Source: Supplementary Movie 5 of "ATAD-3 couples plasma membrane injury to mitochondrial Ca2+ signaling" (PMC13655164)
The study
The authors wound the epidermis of living, immobilised adult C. elegans with a laser, needle or ultrasound, film calcium inside mitochondria, and test which mitochondrial proteins affect it. The best-known entry route is the mitochondrial calcium uniporter, MCU-1; EMRE-1 is a regulatory subunit of its complex.

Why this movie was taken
It shows an emre-1 deletion mutant, for comparison with wild-type and mcu-1 mutant animals filmed in other movies. The single green channel is mito::GCaMP5, a calcium sensor in epidermal mitochondria (brighter when mitochondrial calcium rises). Spinning-disk confocal, one panel. The wound is a large-scale one made with a pulsed UV laser, about 10 µm across according to the methods. The wound site is not marked in the frames. No clock is printed and the frame interval is not stated; the paper's matching measurements cover about 2 min after wounding. The scale bar is unlabelled, probably 10 µm as in the matching figure.

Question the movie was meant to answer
In an animal lacking EMRE-1, does mitochondrial calcium in the epidermis change after a large laser wound, and if so when, where and in what pattern?

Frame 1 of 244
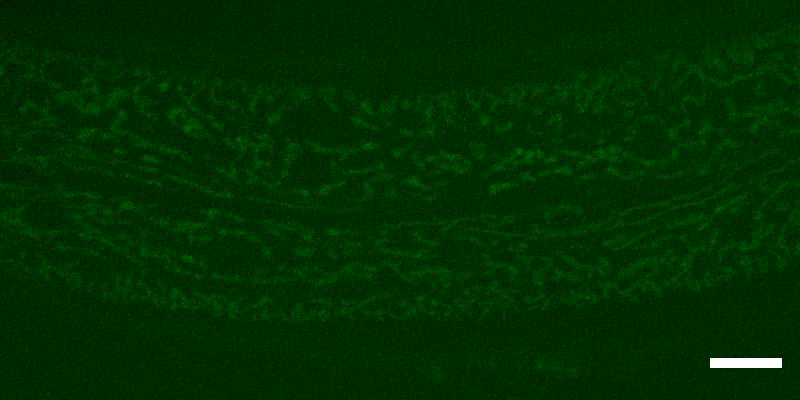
The epidermis of this adult worm is mostly one giant syncytium, hyp7, a thin sheet under the cuticle whose many nuclei share one cytoplasm. With no cell borders inside it, calcium entering at a wound can spread far through the sheet. Earlier work showed that epidermal wounding raises cytosolic calcium, which helps drive actin-based closure, and that mitochondria take some of it up and respond with reactive oxygen species that aid repair. Uptake normally runs through MCU-1, driven by the inner-membrane voltage. In mammals EMRE keeps that channel conducting and couples it to its calcium-sensing gatekeepers. Deleting emre-1 therefore asks whether wound calcium can still reach the matrix, through a partly working uniporter or another route.

The mitochondria are at low matrix calcium now: mito::GCaMP5 is so dim that the network shows clearly only when brightened, and no patch stands out as a focus of calcium entry. The network looks intact, with short rods and bent tubules in the outer parts of the sheet and long filaments along the body axis in between. The dark oval gaps are probably nuclei or other organelles. I see no wound damage, so this is probably the resting state, though dimness alone cannot separate low calcium from low sensor expression.

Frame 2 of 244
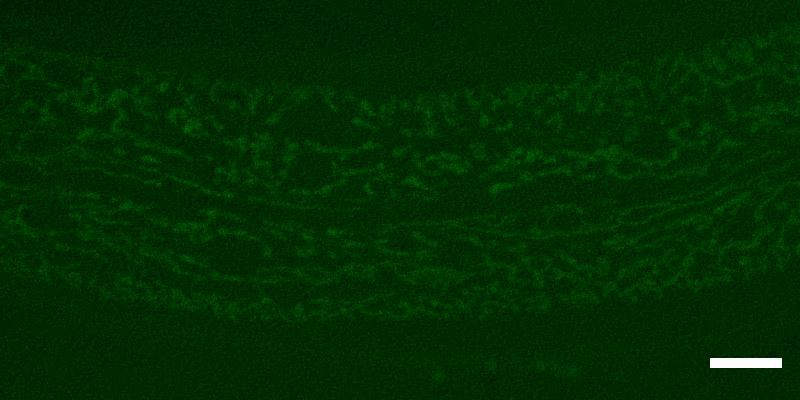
The mutant's epidermal mitochondria stay at low matrix calcium: mito::GCaMP5 is as dim as before across the sheet, with no bright focus and no front spreading from any point. The same mitochondria can be recognised in both frames, including the tubule curving around an oval gap and the long filaments beside it, so the network has not fragmented, swollen or moved. Slight differences in brightness and sharpness amount to no more than noise, so they do not report fission, fusion or transport.

No gap has opened in the network, so there is still no sign of the laser hit. This pair therefore supports the resting-state reading and says nothing yet about whether wound calcium can enter without EMRE-1. It does give a baseline: a real response should exceed this frame-to-frame flicker and persist in the same mitochondria.

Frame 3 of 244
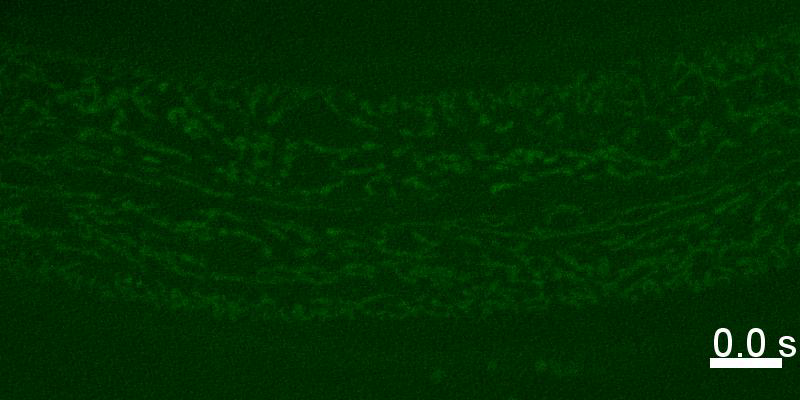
The mutant's epidermal mitochondria are still at resting matrix calcium. mito::GCaMP5 stays dim across hyp7, and no group of mitochondria brightens beyond the earlier frame-to-frame flicker. The same long filaments and curved tubules remain in place, with only slight changes in sharpness, and the sheet shows no new gap, torn network or local swelling that would mark the laser hit.

A clock now appears, reading 0.0 s. It probably sets time zero at or just before wounding, which would make the first two frames pre-wound baseline, but the frame itself does not show which. If the pulse has already been delivered, calcium has not yet raised the matrix signal visibly. That would not show that losing EMRE-1 blocks uptake, because calcium must first enter the cytosol, cross the inner membrane and bind the sensor. The frames that follow have to settle that.

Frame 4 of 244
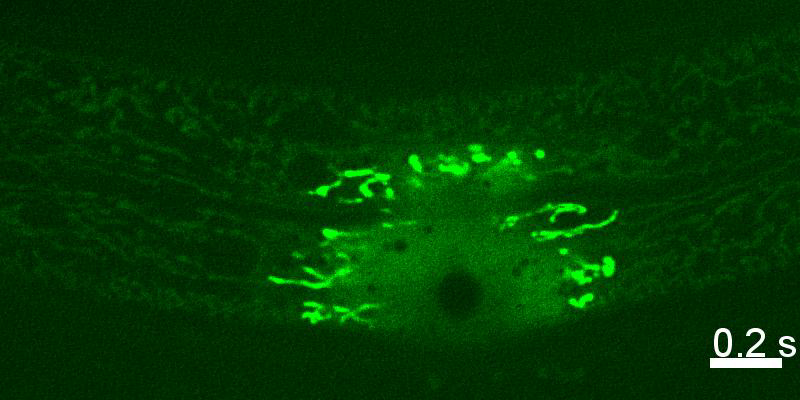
The laser has struck between 0.0 and 0.2 s, and mitochondria bordering the damage have already reached high matrix calcium without EMRE-1. Frame 3 was therefore baseline. The brightest mitochondria form a broken ring, and whole rods and tubules light up while neighbours just outside stay dim. Calcium has probably flooded in through the torn membrane and reached only nearby organelles so far.

Inside the ring, distinct mitochondria have given way to a diffuse mito::GCaMP5 haze. Most likely the blast ruptured them, spilling sensor into calcium-rich cytosol, so the haze probably reports released sensor rather than matrix uptake. The round dark area within it may be the wound hole, a gas bubble or a nucleus excluding the sensor.

So EMRE-1 is not needed for this first rise, but the route is open: residual uniporter activity, another pathway, or inner membranes made leaky by the blast could each deliver calcium this fast and this locally.

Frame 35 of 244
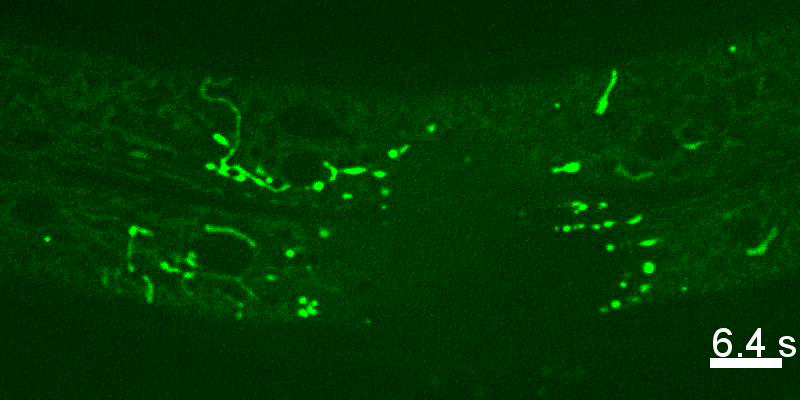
Cytosolic calcium crosses the sheet within about 1.5 s, yet most mitochondria stay dim. A faint diffuse mito::GCaMP5 rise runs outward at roughly 25 µm/s, leaves probable nuclei dark and is still present at 6.4 s. That is too fast for spilled sensor to diffuse, so it probably reports calcium through a little sensor outside the mitochondria. Without EMRE-1, matrix loading lags this wave: single rods and tubules brighten from about 1-2 s, roughly nearest first, reaching about twice as far from the wound centre by 6.4 s beside neighbours that stay dim. Each mitochondrion's own threshold for uptake or leak, rather than calcium's arrival, probably sets the delay.

The tissue also recoils: one wound margin retracts about 4-7 µm within 3 s, probably from released tension or body pressure, while the other barely moves. The bright central haze, probably spilled sensor, fades mostly within 3 s. The dark disc goes too, so it was more likely a bubble than a nucleus.

Rim tubules bead or round up within about 2 s, and a few bright ones then vanish. Earlier work found slower MIRO-1-dependent fragmentation, over minutes (PMC7044169); blast damage or osmotic swelling could act sooner.

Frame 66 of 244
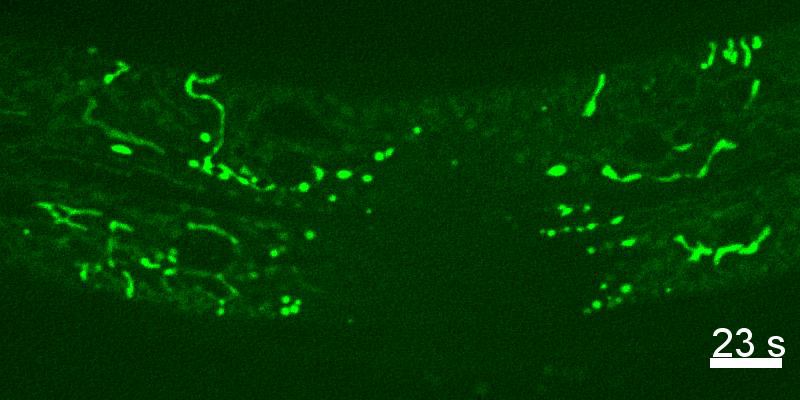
Without EMRE-1, matrix calcium keeps rising in more distant mitochondria, mostly between 6.4 and 13 s, then only slowly. Rods and branched tubules on both sides of the wound fill among dim neighbours. Most hold their signal, so uptake probably outpaces efflux or the sensor is near saturation, but one L-shaped tubule dims by roughly half between 7 and 23 s, so some clearance, leak of sensor or thinning can occur.

Distance orders these responses only loosely: on one side, a far branch brightens before its nearer arms, and two tubule segments light early while the stretch joining them fills over about 10 s. Thresholds or entry capacity therefore probably differ between mitochondria, and along one if these segments share a matrix.

Several rim rods round up while distant bright tubules stay elongated, which fits local calcium or osmotic swelling. Two rim bodies vanish between 6.4 and 8 s. One had first swollen from a rod into a sphere, then faded in place to a faint cloud while its neighbours stayed sharp, so rupture is more likely than loss of focus. The mitochondria-poor zone does not narrow after its initial recoil: both margins now shift together, which is whole-worm movement.

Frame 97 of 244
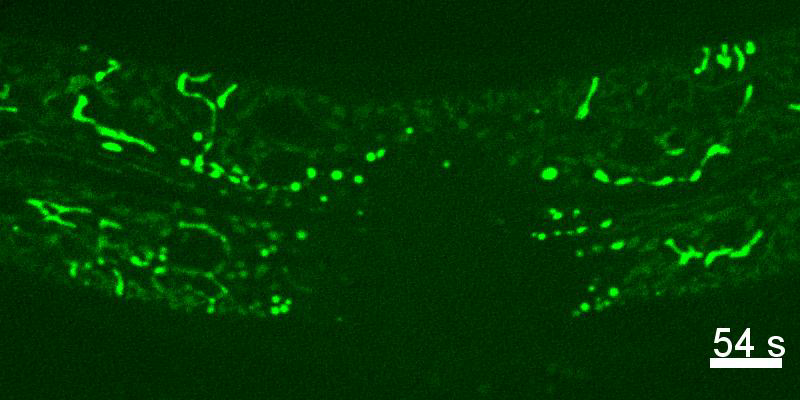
The mutant's epidermal mitochondria are still taking up calcium one at a time, long after cytosolic calcium swept the sheet, so entry without EMRE-1 is slow and staggered. A short rod beside the hooked tubule goes from barely detectable at 28 s to bright by about 40 s. A dim tubule farther out fills along its whole length over a similar time. The oval mitochondrion touching it was bright throughout, so two organelles in nearly the same cytosol differed. That favours differences in each one's uptake capacity or inner-membrane leak over calcium arriving late. Earlier responders mostly stay bright, so clearance remains weak.

Shape change now runs ahead of matrix calcium. Near the wound, many mitochondria that are still dim have shortened into small blobs, while dim ones more than about 25 µm from the margin stay elongated. A signal spreading from the wound, perhaps cytosolic calcium or osmotic stress, can therefore fragment or round them before their matrix loads strongly. Bright tubules follow: the hooked tubule's stem thins and breaks up, and a long tubule across the wound becomes more beaded. Both wound margins shift together, so the mitochondria-poor zone keeps its width.

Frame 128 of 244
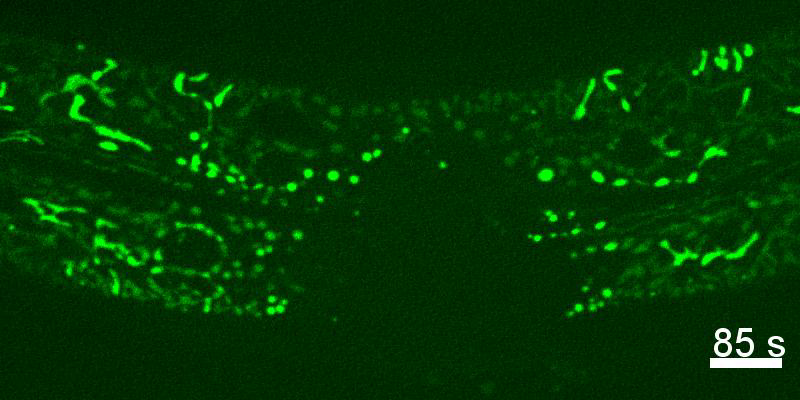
Without EMRE-1, mitochondria are still being recruited to high matrix calcium more than a minute after the wound, and each one then mostly holds its signal. Beside a rod that was already bright, a curved mitochondrion goes from barely visible at 54 s to bright by about 70-75 s, with a small oval one below it. Across the wound, a broad, plate-like mitochondrion and its arms fill gradually, while an angular one nearer the ventral or dorsal edge brightens mainly between 70 and 80 s. Recruitment follows distance only weakly, which again favours differences in uptake or inner-membrane leak between organelles.

Many dim mitochondria also become slightly more visible, so a weak, slow, widespread rise probably underlies these strong responses.

The long tubule across the wound now looks like separate beads as its bridges fade, and the loop around an oval gap becomes patchier; fission or extreme thinning would fit. Dim mitochondria near the margins remain blob-like while far ones stay elongated, so rounding still does not wait for strong matrix loading. The mitochondria-poor zone does not visibly narrow.

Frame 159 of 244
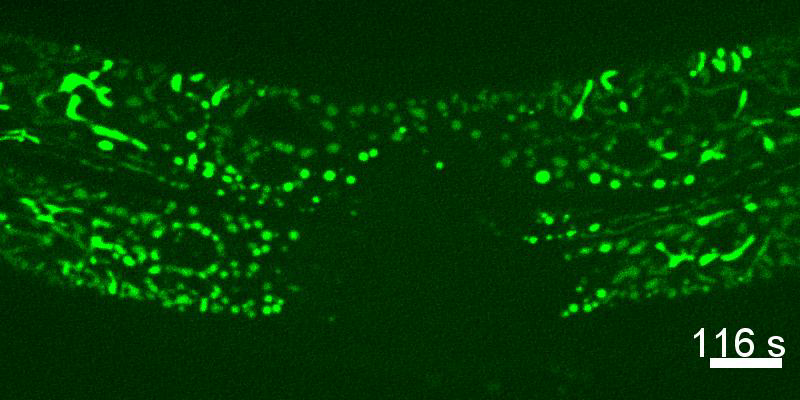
Without EMRE-1, matrix calcium begins to rise together across the whole sheet at about 111 s on the printed clock, after nearly a minute of slow drift and single recruitments. On the side with the three-part bright tubule, a small oval mitochondrion brightens by about 100 s, and a spindle-shaped one nearby climbs slowly and is bright only at 116 s. Then dim and half-bright mitochondria at every distance from the wound steepen within a few seconds of each other, and about half now show strong signal. Focus does not explain this: the cytosol between them stays level and their outlines stay sharp.

A shared biological trigger is not established either. Other animals filmed in this series change pace at the same clock reading, in worm movement and shape as well as sensor signal, so a slower true recording rate than the clock prints is likely. The order of events from here is sound; speeds are not.

Fragmentation also continues: the loop around the oval gap is now largely beads, and the thin stalk joining the broad mitochondrion to the bead chain is no longer visible. The separated pieces stay bright, so their inner membranes probably still retain sensor and calcium. The mitochondria-poor zone does not narrow.

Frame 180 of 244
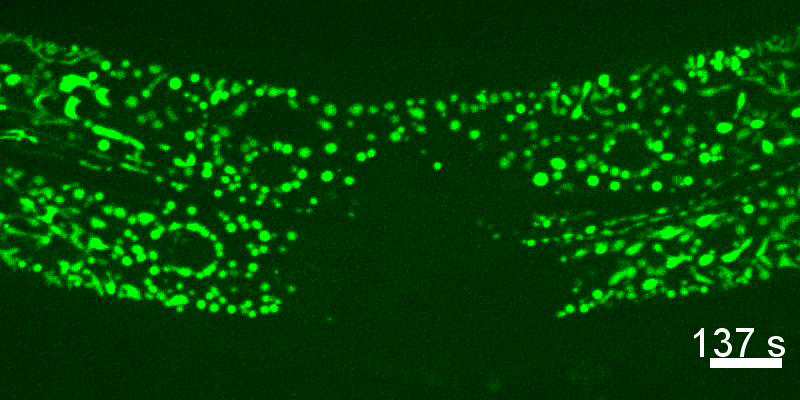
Without EMRE-1, the shared rise that began at about 111 s has become sheet-wide, so most visible epidermal mitochondria now report raised matrix calcium. Roughly half had a strong signal at 116 s and more than four in five do by 137 s, on both sides of the wound and with little regard to distance, including the ring around an oval gap, probably a nucleus. Abrupt recruitment continues on top of it: two oval mitochondria and a lens-shaped one among the long filaments each turn bright within about 3-4 s on the printed clock, and another near the sheet's edge follows by 130 s. Such jumps fit a threshold in each organelle, perhaps sudden inner-membrane leak, though residual uniporter activity remains possible.

Rounding spreads as well. A crescent becomes a ball by about 130 s, and an angular mitochondrion separates into rounded lobes. Calcium overload with swelling could cause both changes, but this sensor cannot show membrane voltage or permeability. The rounded organelles stay bright, so they have not visibly lost their sensor. The mitochondria-poor zone does not narrow.

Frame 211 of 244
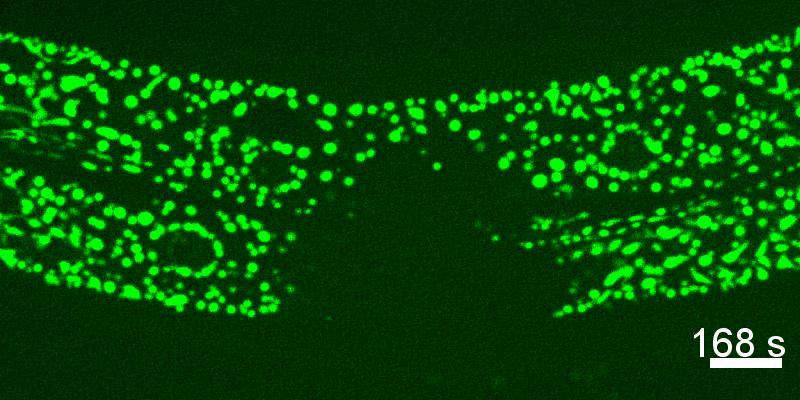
Without EMRE-1, the mitochondria that lagged earlier are now catching up, so nearly the whole visible network reports high matrix calcium. Mito::GCaMP5 rises fastest between about 147 and 158 s, in many dim rods and beads together on both sides of the wound, then changes less by 168 s. The earlier differences between neighbours therefore look more like differences in timing or threshold than a lasting inability to load calcium. Sustained high cytosolic calcium could drive this through residual uniporter activity or inner-membrane leak; matrix pH might contribute. Brightness near the display limit hides differences among the strongest responders, so levelling off need not mean that uptake has stopped.

Fragmentation now reaches the long filaments along the body axis, which become rows of short rods and beads, while a bright tubule on the opposite side splits into pieces. Near a probable nucleus, elongated mitochondria shorten into plump ovals, consistent with swelling or constriction. The pieces keep their signal, and the mitochondria-poor zone still does not narrow.

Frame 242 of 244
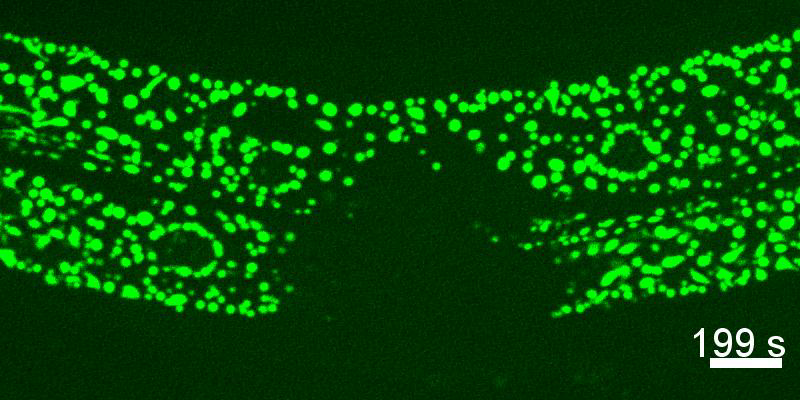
The mutant's epidermal mitochondria approach a plateau of high matrix calcium, which they hold from 168 to 199 s. Nearly all stay bright and none of the strong responders visibly dims, so calcium is not being cleared to any visible degree. Continued entry, weak export or leaky membranes could each explain this, and a near-saturated display would hide modest changes.

Shape change has also slowed. Fragments of the axial filaments become slightly plumper, probably still swelling, while most rods, balls and the bead rings around probable nuclei keep their form and position. A few filaments far from the wound remain elongated, so fragmentation is incomplete. The mitochondria-poor zone is neither repopulated nor narrowed.

Without EMRE-1, then, calcium signal rises at once at the rim, spreads mitochondrion by mitochondrion well behind the cytosolic wave, steepens across the whole sheet from about 111 s and becomes nearly network-wide by about 160 s on the printed clock. EMRE-1 is not essential for this rise, but only the wild-type and mcu-1 movies can show whether its loss alters speed or pattern, or whether MCU-1 carries the calcium.

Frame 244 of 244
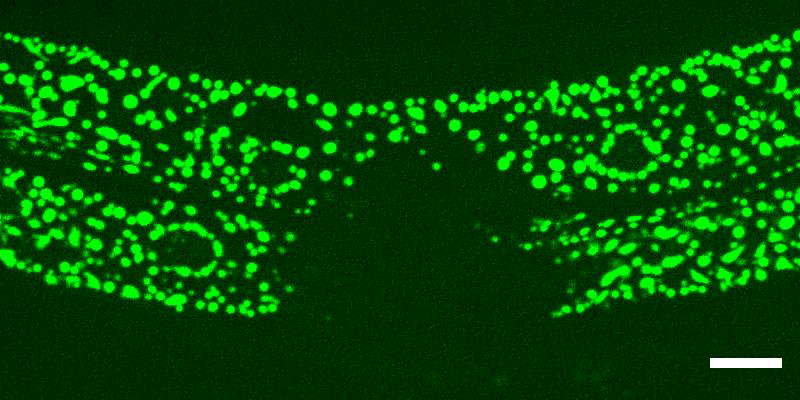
The mutant's epidermal mitochondria do not visibly change over the last second or so: each keeps its shape, position and strong mito::GCaMP5 signal, from the plump ovals and short rods among the axial filaments to the bead rings around probable nuclei. The last frame has no clock, but follows one reading 200 s. Slight differences in sharpness are no more than flicker. Matrix calcium therefore stays high to the end of recording, with no recovery toward rest.

The mitochondria-poor zone also persists, at least 20 µm across if the bar is 10 µm, so wider than the nominal 10 µm wound. Organelle loss and early tissue recoil probably carried it beyond the membrane hole. Its steady width does not show that the wound stayed open: with only mitochondria labelled, membrane resealing or actin-ring assembly inside it would go unseen.

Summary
Hyp7, the main epidermal syncytium, shares one cytoplasm, so calcium entering at a wound can reach mitochondria far away; uptake normally runs through MCU-1. In this emre-1 mutant, mito::GCaMP5 stays dim up to 0.0 s. By 0.2 s rim mitochondria are bright around a diffuse haze, probably sensor spilled from ruptured organelles. A faint diffuse wave, probably cytosolic calcium, crosses the sheet at roughly 25 µm/s within about 1.5 s, and one wound margin recoils 4-7 µm within 3 s. Most mitochondria stay dim behind the wave. From 1-2 to 13 s, selected rods and tubules farther out turn bright, and recruitment continues one by one past 100 s. Meanwhile, dim mitochondria near the wound shorten and round up before they load. At about 111 s the signal steepens together across the whole sheet; nearly the whole network is bright by about 160 s and stays so to the end, just after 200 s. The cleared zone does not visibly narrow, but membrane resealing or actin assembly would be unseen here. After 110 s the printed clock may understate real time, because other animals in the series change pace at the same reading.

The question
Yes: without EMRE-1, the mitochondrial calcium signal rises strongly, but late. It starts at the rim within 0.2 s (frame 4), spreads unevenly between neighbours (frames 35-128), rises sheet-wide from about 111 s (frames 159-211) and does not recover (frames 242-244). Loading lags the cytosolic wave by tens of seconds in most mitochondria, so the delay lies in crossing the inner membrane, not in calcium's spread. For comparison, one of the paper's other large-wound films fills nearly its whole network behind a front within about 5 s, while another is patchy and late like this mutant. The supplied file labels and titles disagree about which is wild type and which is mcu-1, so I use them only to show that both patterns occur. EMRE-1 is not essential for the rise; its absence fits delayed entry. The movie does not identify the route: residual MCU-1 activity, another pathway or leaky inner membranes all remain possible, and pH might contribute.

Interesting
1. Neighbouring mitochondria load calcium tens of seconds apart although the cytosolic wave reached them within a second or so of each other (frames 4-128). Each may have its own uptake threshold or sudden membrane leak. The asynchrony is clear, its cause is not. Test: film cytosolic calcium and membrane voltage with the matrix sensor, and repeat in an mcu-1; emre-1 double mutant.

2. Shape and matrix calcium are partly uncoupled. By 54 s dim mitochondria near the wound are already blob-like while some bright ones remain elongated. In the paper's micu-3 film, whose title reports no uptake, mitochondria near the wound round up too, and earlier work found typical fragmentation in mcu-1 mutants and none of it dependent on DRP-1 (PMC7044169). Rounding probably follows cytosolic calcium or osmotic stress. Moderate confidence, as dim shapes are hard to resolve. Test: a calcium-independent matrix marker, in miro-1 mutants and at altered osmolarity.

3. The steepening at 111 s is sharp and independent of distance, yet it falls at the same clock reading in other animals. A change in recording pace is likelier than a biological switch, so late rates should not be compared with early ones. Test: check the acquisition timestamps, then film continuously at one rate.

4. The cleared zone is roughly 20-40 µm across if the bar is 10 µm, wider than the nominal wound, and is not repopulated. Organelle rupture and early recoil may both widen it. Persistence is clear; mechanism is a guess. Test: image membrane, actin and mitochondria together for hours.

